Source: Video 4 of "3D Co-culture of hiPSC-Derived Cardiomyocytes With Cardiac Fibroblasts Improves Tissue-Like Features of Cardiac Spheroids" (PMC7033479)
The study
The authors culture human iPSC-derived cardiomyocytes, alone or with primary human cardiac fibroblasts, as flat cultures or scaffold-free spheroids, and compare structure, gene expression, electrical activity and beating.

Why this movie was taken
It belongs to a comparison of spheroid sizes. Large (about 400 µm) and small (about 50 µm) aggregates were made from the same cardiomyocyte-fibroblast suspension, the small ones in non-adhesive microwells. This is probably a small one. Green fluorescence reports intracellular calcium; the indicator is not named in the text available. Single panel, no labels, clock or scale bar; frame interval unknown. Many consecutive frames are duplicates (about 480 distinct of 1917).

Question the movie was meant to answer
How does the calcium signal behave over time and across the aggregate?

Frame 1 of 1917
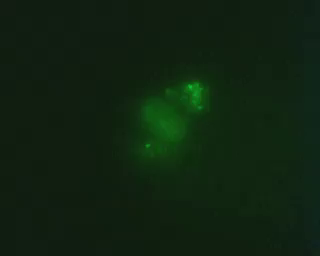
This is probably a small aggregate of human iPSC-derived cardiomyocytes mixed with cardiac fibroblasts, self-assembled without a scaffold. In each cardiomyocyte an action potential opens L-type calcium channels, and the entering calcium triggers further release from the sarcoplasmic reticulum through ryanodine receptors. Calcium binds troponin and the cell contracts; SERCA and the sodium-calcium exchanger then clear it. iPSC-derived cardiomyocytes are immature and often fire spontaneously, and gap junctions can carry the impulse between cells. Fibroblasts supply matrix and may couple electrically, but do not normally generate such transients. The calcium indicator therefore tests whether this little tissue cycles rhythmically, and whether its cells fire as one unit.

At this moment the main oval body carries a dim, fairly even calcium signal with no cell standing out, as expected of an aggregate between beats, though one frame cannot separate diastole from a weak transient. The adjoining granular clump and an isolated speck on the opposite side are much brighter. They could be calcium-overloaded, dying cells or debris holding concentrated dye, or simply live cells in better focus. If they stay constant while the body flashes, they are probably not part of the beating tissue. Out-of-focus light blurs individual cells, so synchrony will be easier to judge than cell-by-cell timing.

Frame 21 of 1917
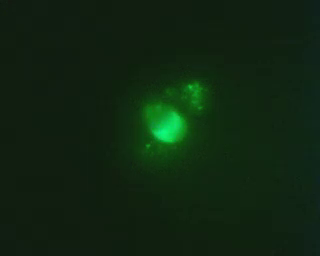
The aggregate fires a calcium transient, and calcium rises in sequence along its long axis rather than everywhere at once. After a quiet start, which supports reading the first frame as diastole, one end and the middle light up while the opposite end stays dim. That far end then becomes brightest as the first end fades, though it stays above rest. The first cells are therefore already clearing calcium, probably through SERCA and sodium-calcium exchange, while the later ones are near their peak.

Well-coupled cardiac tissue would cross tens of micrometres in about a millisecond, so a delay visible at video rate suggests weak gap-junction coupling, a fibroblast-rich barrier, or a slow calcium wave. Two separately paced cell groups remain possible; only repeated beats in the same order would argue against that.

The body also looks shorter and rounder, consistent with contraction, although the changing brightness blurs its outline. The granular clump and speck do not flash, so they are probably not excitable tissue.

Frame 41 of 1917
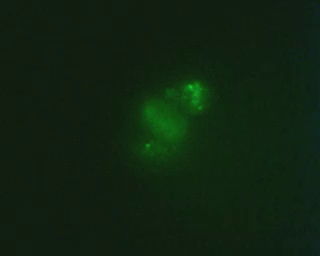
The far-end cells finish the first beat by clearing their calcium to near rest. The end that fired first then starts a second transient by itself. Its return with the opposite end still dim suggests that this end can lead, although two beats cannot exclude independent pacing.

The active cells are evenly bright up to a sharp border with the dim end. This fits two cell groups with poor gap-junction coupling or a fibroblast-rich boundary better than the slow calcium wave I suggested earlier, which should advance as a moving front. The leading group then falls to near rest, and no far-end flash is visible this time. Conduction may have failed at the border because the far cells were still refractory, but a brief flash could have been missed.

The body is longer again with calcium low, consistent with relaxation. The clump and speck still do not cycle.

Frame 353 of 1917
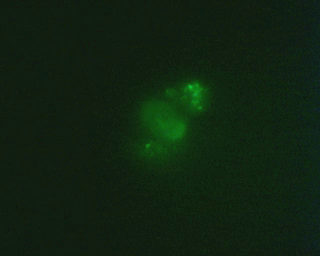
The leading cells keep firing, but their pacemaker slows: beats come about every 20 frames at first and about every 40 from roughly frame 120. The cause is not visible.

The far half answers only some beats, and its timing varies. Around frames 77-89 and again at 321-341 it fires a few frames after the leaders, as delayed conduction across the border would. Around 177-193 it fires while the leaders are near rest, about 27 frames after their last beat, and the leaders then fire at nearly their usual interval while the far tip is still clearing. That solo response is hard to explain by simple conduction, so the far cells probably have some automaticity of their own, although a very long delay remains possible.

Each far response begins in a band along the border and clears last at the tip. Its trigger therefore lies beside the border, whether that is current leaking from the leaders or a local pacemaker. I dismissed a travelling calcium wave too readily, because this gradient fits a slow front too.

Calcium climbs abruptly and falls more slowly, as expected of rapid channel-driven release followed by pumping by SERCA and sodium-calcium exchange. The far tip is still clearing now. Resting calcium looks little changed, and the clump and speck remain silent.

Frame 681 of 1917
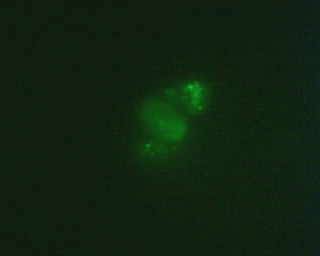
The leading cells keep their rhythm at about one beat per 40 frames, but over eight beats the far half fires only twice. Around frame 460 it fires about 20 frames after the leaders, when they are nearly back at rest. Around 645-665 it rises about 9 frames after them and becomes brightest as they fade. The order is leaders then far half both times, but the delay more than doubles, so conduction with a fixed delay does not fit. Intermittent coupling or a slow far pacemaker would both explain it.

Within the leading half, the cells nearer the border brighten before the outer end, then the whole group is evenly bright while the far half stays dim. The beat therefore probably starts near the border rather than at the outer end, as I had assumed. The pause then lies at the border itself, which weakens a continuous slow calcium wave and fits few gap junctions or intervening fibroblasts. Beyond it, calcium again rises first beside the border and clears last at the far tip.

Resting calcium is not visibly raised, so clearance still keeps pace with release, and the clump and speck remain silent.

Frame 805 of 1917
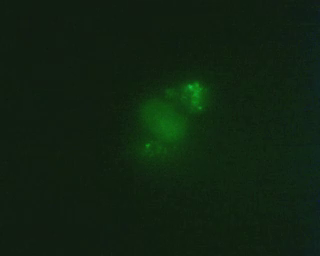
The leading cells fire three strong transients in this stretch, and all three stop at the border. Their calcium climbs abruptly, then falls over several steps toward rest, as expected when SERCA and sodium-calcium exchange outlast the brief release. The far half shows no clear flash, even well after the leaders have cleared. Missed flashes are unlikely, because the far cells' earlier transients lasted long enough to be caught.

Three silent beats in a row argue against refractoriness as the whole explanation, since the far cells had several cycles to recover. The leading cells may deliver too little current through sparse gap junctions, or the far cells may follow a slower rhythm of their own that is not yet due.

Within the leading half, the outer end is among the last regions to clear, which fits a start nearer the border. At the end, the middle and the cells beyond the border are slightly brighter, too weakly to call a new beat. Resting calcium looks unchanged.

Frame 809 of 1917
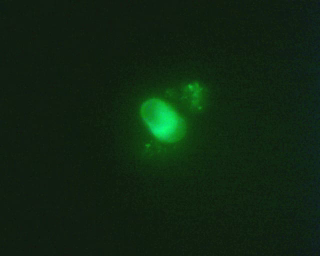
The aggregate starts a new beat in its middle, and this time cells on both sides of the border take part at once. Calcium there jumps from near rest to a strong signal, as expected when an action potential opens L-type channels and ryanodine receptors release stored calcium. The faint central brightening I would not call a beat was probably its first sign.

The active band already extends past the usual border into the far half, leaving only the far tip dim beyond a curved edge. On the other side, the leading half still holds a darker pocket that grades into active cells. Both ends are above rest, though scattered light could account for some of that. The far cells are therefore not waiting for the leaders to peak, as they did on earlier delayed responses. Either conduction across the border is unusually quick here, or a far pacemaker happens to come due at the same moment.

The body has not clearly shortened, which fits calcium rising before force develops. The clump and speck do not flash.

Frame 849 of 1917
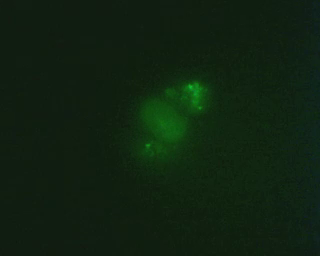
The aggregate completes this beat and returns to rest, with both halves fully active. The dark pocket in the leading half fills with calcium, then the middle declines. The far half keeps rising to its tip and soon matches or exceeds the fading middle, with a peak within the range of its earlier responses. Spread both ways from the middle supports a central start.

SERCA and sodium-calcium exchange then bring the whole body close to rest, with the far half staying slightly brighter for longest. No separate late flash follows, so the two groups act nearly together here. The delay between them therefore ranges from nothing to most of a beat interval, which is more variation than ordinary conduction would give.

One flank pinches inward as calcium falls, then the body regains its smooth oval, consistent with contraction outlasting the calcium peak. The clump stays steady apart from a little light scattered from the active body, so it is not cycling calcium.

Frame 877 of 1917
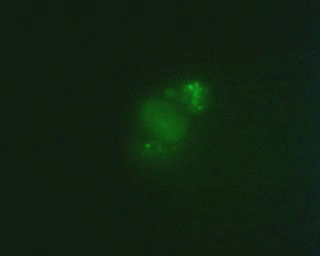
The leading cells fire again, but the impulse probably stops at the border. Calcium rises abruptly and is at first strongest beside that border. The dimmer outer end then catches up and is last to clear, which supports activation spreading outward from near the border. Most of the signal falls quickly, then a small remainder fades more slowly as SERCA and sodium-calcium exchange restore resting calcium.

The far half shows only a faint glow that scattered light could explain, and no separate flash follows as the leaders clear. A very brief response could still be missed.

The near-synchrony of the previous beat was therefore not a lasting improvement in coupling. Far cells that responded then may still have been refractory, or sparse gap junctions may have delivered too little current. Independent pacing at a different rate remains possible, and strict alternation would need more consecutive beats. The end state matches the previous rest, so calcium is not visibly accumulating.

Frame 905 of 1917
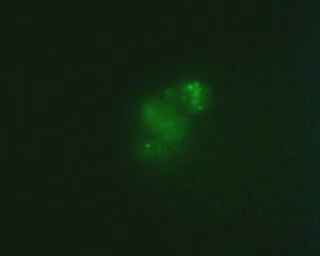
After a rest, the leading cells fire another beat, and again the far half does not visibly follow. Calcium first rises moderately in the middle, then surges through the leading half to the same sharp border. This repeats the weak central brightening seen before an earlier beat, supporting activation that begins near the border and spreads toward the outer end.

Most of the calcium is then cleared quickly, probably by SERCA and sodium-calcium exchange. A residue remains at the outer end, which has not quite returned to rest.

The far half keeps only a faint glow that scattered light could explain, and shows no late flash. If no beat was missed, this is the second failure in a row, so simple alternation is unlikely. Refractoriness, which I offered earlier, also fits less well because the far cells have had longer to recover. Too little current through sparse gap junctions, or a slower independent rhythm in the far group, now seems more likely.

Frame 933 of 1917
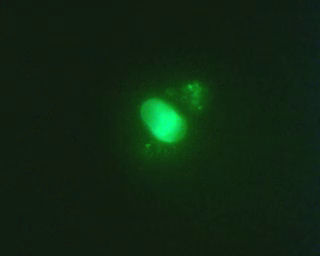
The aggregate finishes recovering and then fires a beat that involves both halves at once. The residue at the outer end of the leading half disappears as SERCA and sodium-calcium exchange finish clearing it, and the whole body rests for most of the interval. Calcium then jumps abruptly across the leading half, which is already near its usual peak when first caught, and a bright band reaches past the border into the far half. Only a crescent at the far tip is still dim.

The rise is too fast here to show where it began. The far tip lags, so within the far half activation again runs from the border outward. The close timing repeats the near-synchronous beat two cycles before the last one and contrasts with the delayed and solo far responses.

During the pause the far cells show no flash of their own. That is expected if they need current arriving through sparse gap junctions, but a slow far pacemaker that fires together with the leaders by chance would look the same.

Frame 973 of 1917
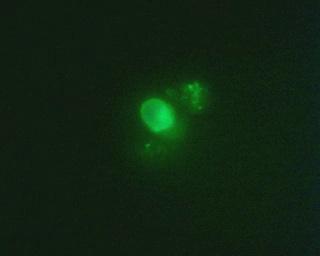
The beat that lit both halves runs to its end, and the aggregate returns to rest before the leading half starts another beat. The far half, including the dim tip crescent, becomes the brightest region as the leading half nears rest. Its calcium then clears last at the tip, as expected if activation spread from the border outward. This response follows two leading beats that probably failed to cross.

The flanks pinch inward as the leading cells' calcium falls, then smooth out at rest, again fitting force that outlasts the calcium peak.

The far cells' success after a longer gap revives slow recovery of excitability, which I had discounted, alongside marginal gap-junction current. A slower rhythm in the far group, now coinciding with the leaders, is equally possible. In the new beat the leaders fill sharply to the border, brightest beside it; the far half has only a faint glow, so it is too early to call failure.

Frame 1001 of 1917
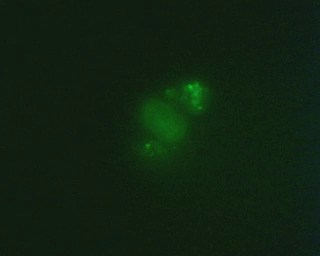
The leading cells complete this beat and return to rest, but the impulse probably stops at the border again. Their calcium, at first strongest beside the border, evens out toward the outer end, supporting spread outward from near the border. It then falls in a smooth decline as SERCA and sodium-calcium exchange outpace release. Residue first runs from the outer end to the border, and the outer end is the last part to clear, as on earlier beats.

The far half keeps only a faint glow, and no flash follows once the leaders have cleared, although a brief one could be missed.

This failure comes directly after a whole-body beat, which fits far cells that recover slowly and receive marginal gap-junction current. Far responses so far have been two to five leading beats apart, so there is no fixed ratio of the kind a simple partial block would give. A slower, irregular rhythm in the far group therefore remains a good alternative. Resting calcium again looks unchanged.

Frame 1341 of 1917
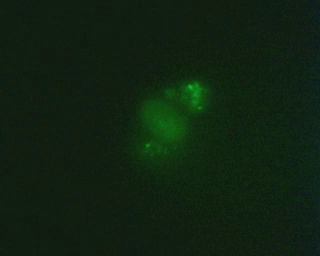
The two cell groups still beat out of step. Over eight more leading beats, still about 40 frames apart, the far half fires three times at very different delays. Near frame 1060 it follows the leaders within a few frames. Near 1170 and 1290 it fires alone, more than 20 frames after their upstroke, when they are near rest. Both solo transients begin beside the border and finish at the tip. Their long delays favour some automaticity in far cells near the border over ordinary conduction, though neither is proved.

The leaders then fire before the far cells have fully cleared their calcium, brightening first beside the border and peaking up to the same sharp edge. Their timing is not visibly reset, so little current seems to pass back. They clear over several steps, with residue left at the outer end and beside the border, and no new far-half flash follows although the body then stays at rest.

An impulse reaching far cells that have only just fired would probably find them refractory, which explains failure directly after a response. Resting calcium matches the earlier rest, so clearance still balances release.

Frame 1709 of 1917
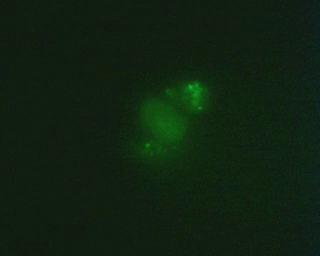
The leading cells fire nine beats here, while the far half changes both its timing and its strength. Near frame 1435 the two groups fire almost together. The far cells fire again by themselves about 53 frames later, the shortest far interval yet, and this transient is only about a third as large as usual. Incomplete recovery of stored calcium or of channels would explain the small size, or fewer cells may have taken part. Near 1590 a full far response follows the leaders by about 12 frames, and then two leading beats pass without one.

In the last of these, calcium is first strongest beside the border, with a darker pocket toward the outer end. That pocket then fills while the rest brightens further, so the outer cells were still rising. This supports a start near the border, and the step between pocket and active cells hints at delayed activation of a small cell group. Fast closure of release, with SERCA and sodium-calcium exchange working together, would explain the quick fall.

The far cells last fired about 80 frames before that beat, so simple refractoriness is a weak reason for its failure. Resting calcium matches the earlier rest, so the uneven coupling persists without visible overload.

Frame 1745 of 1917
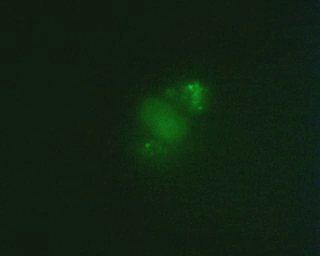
The leading cells fire again from rest, and for the third beat running the far half stays silent. Their calcium is already high throughout the half when first caught, strongest in a wedge beside the border, as expected if activation starts there. It falls quickly to a band of residue from the outer end to the border, then to rest as SERCA and sodium-calcium exchange finish clearing it.

The far cells show only a glow attributable to scattered light and no late flash. Having stayed quiet through the two previous beats too, they had more time to recover, so simple refractoriness after a recent response is a weaker explanation here than marginal gap-junction current, perhaps combined with slow recovery. A slow far pacemaker that is not yet due would also stay silent.

At the end, the middle and far half are slightly brighter than at the previous rest. This is probably the first sign of a beat in the middle of the aggregate, but it is too weak to show which group begins it.

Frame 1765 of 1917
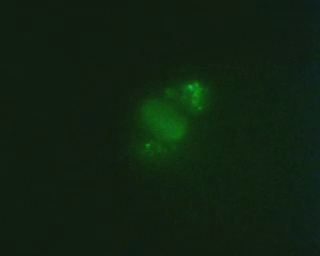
Both halves fire together this time, after three leading beats that left the far half silent. Calcium jumps in a wedge across the middle that already reaches into the far half when first caught. A darker pocket remains in the leading half and the far tip is dimmest. The bright region then extends until only a crescent at the tip lags, while the pocket also fills. Spread both ways from the middle fits a start near the border, but the two groups rise too nearly together to say which one led.

The far half then stays brightest as the leaders clear, and its tip is last to approach rest. The flanks pinch inward during the decline and then smooth out, again fitting force that outlasts peak calcium.

This repeats the earlier near-synchronous beats. Far cells that recover slowly and receive marginal gap-junction current could explain a success after three failures. So could a slow far rhythm that coincides with, or is captured by, the leaders. The varying number of silent beats between responses argues against a fixed conduction ratio.

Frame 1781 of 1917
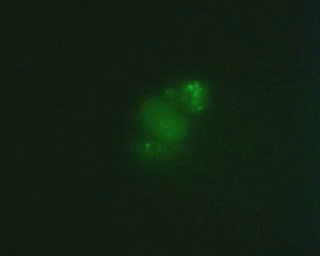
The far cells finish clearing the calcium from the whole-body beat, and the aggregate settles into rest. At first calcium is still highest toward the far tip, while the leading half is already near rest. The tip then fades during the interval, and otherwise the body barely changes. This slow tail is probably SERCA and sodium-calcium exchange removing the last calcium after release has stopped. The flank becomes slightly fuller, which fits the end of relaxation, although the fading tip also alters the apparent outline.

The leading cells do not fire again while the far cells recover, so the longer-lasting far-half transient does not visibly send a beat back across the border. The leaders may still have been refractory, or the coupling may be too weak in that direction.

The middle is now at its lowest level, which is dimmer than just before the last beat. The glow seen then was therefore probably a true early rise rather than thicker tissue. Whether the next impulse involves the far half is not yet visible.

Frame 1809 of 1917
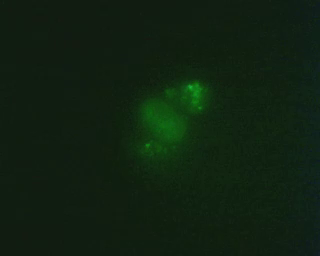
The leading cells fire again after a quiet rest, and the impulse probably stops at the border, directly after a beat that lit both halves. Their calcium is high throughout the half, up to the same sharp edge. Within a few images it falls to two weak patches, at the outer end and beside the border, which then fade as SERCA and sodium-calcium exchange finish clearing it.

The far cells show only a glow that scattered light could explain, and no late flash, though a brief one could be missed. Failure on the beat after a far response has been the rule, and the far cells' longer transient suggests that they recover later than the leaders. Slow recovery of excitability, combined with marginal gap-junction current, explains this failure well, as does a far rhythm slower than the leaders'.

The leaders return after roughly their usual interval, so the far response did not visibly reset their pacemaker. That favours a rhythm set in the leading group, with little influence coming back across the border. Resting calcium again looks unchanged.

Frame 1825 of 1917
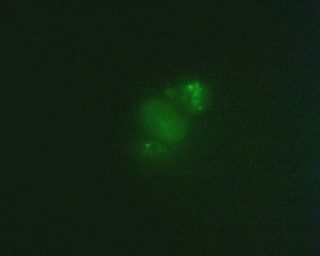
The aggregate stays at rest between beats, and the leading cells finish clearing the last of their calcium. A faint residue at their outer end fades into the surrounding tissue early in the interval, so the previous beat was not quite over when I described it as cleared. This slow tail is probably SERCA and sodium-calcium exchange working at low calcium, where removal slows.

The far cells still show no flash, well after the leaders' transient ended. A delayed crossing of that beat is therefore unlikely, which strengthens the reading of a failure at the border. Nor do the far cells fire on their own during this pause, as expected if they depend on current from the leaders, though a slow pacemaker there could simply not be due.

The middle and far half remain slightly brighter, as in earlier rests. That level is steady, unlike the small rise that came before some beats, so it does not signal a new beat.

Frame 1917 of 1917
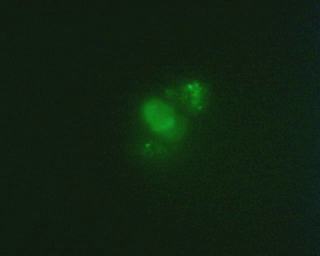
The leading cells fire three more beats at their usual interval, and the far half answers between the first two. About 16 frames after the first upstroke, when the leaders have largely cleared, calcium rises in a bright band beside the border, sweeps the far half and clears last at the tip (frames 1845-1865). The leading half shows only the glow expected from scattered light. This far transient again begins beside the border, so its trigger lies there, but the long delay fits a separate far pacemaker at least as well as very slow conduction.

The leaders then fire on time, while the far tip is still clearing, so the far response does not visibly reset them. No new far flash accompanies this beat, as expected of cells that have just fired. After a quiet pause, calcium jumps again and fills the leading half up to the same sharp edge. It is already falling as the movie ends, highest beside the border. A delayed far response would come later than this, so the last outcome stays open.

The leading group still clears its calcium fully between beats, so throughout the movie its pacing stays more reliable than its coupling to the far half.

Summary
Calcium enters these cardiomyocytes with each action potential and triggers store release; SERCA and sodium-calcium exchange then clear it. Here that machinery cycles reliably, but the tissue behaves as two domains. The leading half fires 49 times, with near-complete return to rest. Its intervals lengthen from about 20 to 40 frames by about frame 120, then hold at 41 ± 3. The far half gives 15 clear transients and one weak one (around 1490), one to five leading beats apart. Four nearly coincide with a leading beat (around 810, 933, 1436, 1750). Six follow it within about 3 to 12 frames (around 20, 83, 331, 657, 1063, 1594). Six come 16 to 28 frames after it, with the leaders at or near rest (around 183, 463, 1173, 1293, 1490, 1849). In all 16 the tip rises after the cells beside the border. This mixture argues against simple conduction failure: the far half probably has its own slow rhythm, sometimes captured by or merging with the leaders. Resting calcium shows no build-up, and flank pinching suggests contraction, supported by a tiny shift of the neighbouring clump that peaks just after the leaders' calcium.

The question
The movie answers this clearly for the pattern, but only partly for its cause. Over time, calcium rises abruptly, falls more slowly and returns to near rest between leading beats. Across the aggregate it is not uniform: a sharp border separates a regular half from an irregular, less frequent one (frames 1793 and 1913 show the leaders alone; 185 and 1849 the far half alone). Whole-body beats occur (809–849, 933–973, 1745–1765), but only about ten leading beats in 49 recruit the far half promptly. In a companion movie, a larger-looking spheroid lights up at every sampled site on every spontaneous beat, with almost no visible delay, so such splitting is not a feature of every aggregate in this study. Absolute rate, cell identity and electrical coupling cannot be read. One aggregate, probably a small one, cannot show whether size causes this behaviour.

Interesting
First, far-half transients occur at varying points of the leaders' cycle, with no visible resetting of the leaders: their intervals average 41 frames with a far beat and 40 without. This suggests two weakly coupled pacemakers, although very delayed conduction is possible, and the start beside the border would suit either. Human iPSC-cardiomyocyte grafts in rabbit heart likewise drift against the host rhythm and lock to it intermittently, there without evidence of functional gap junctions [PMC12477673]. I am moderately confident; simultaneous voltage and calcium imaging, or cutting along the border, would test whether the far half beats alone.

Second, the border stays in the same place throughout. It could be a fibroblast layer, sparse gap junctions, or the seam between two fused clusters. In fused spheroids, a fibroblast block delayed impulses by about 100 ms, against 6 ms across cardiomyocytes, and stopped them in 9 of 35 tissues [PMC5929561]. The border is certain, its nature a guess. Staining for connexin 43, vimentin and troponin, and comparing aggregates without fibroblasts, would distinguish these.

Third, leading beats slow early, then stabilise. The cells may be recovering from handling, cooling, or responding to illumination; uneven frame duplication could also distort intervals. I am fairly sure of the spacing change, but unsure of a physiological cause. Timestamped recordings at controlled temperature, with varied light dose, would test it.

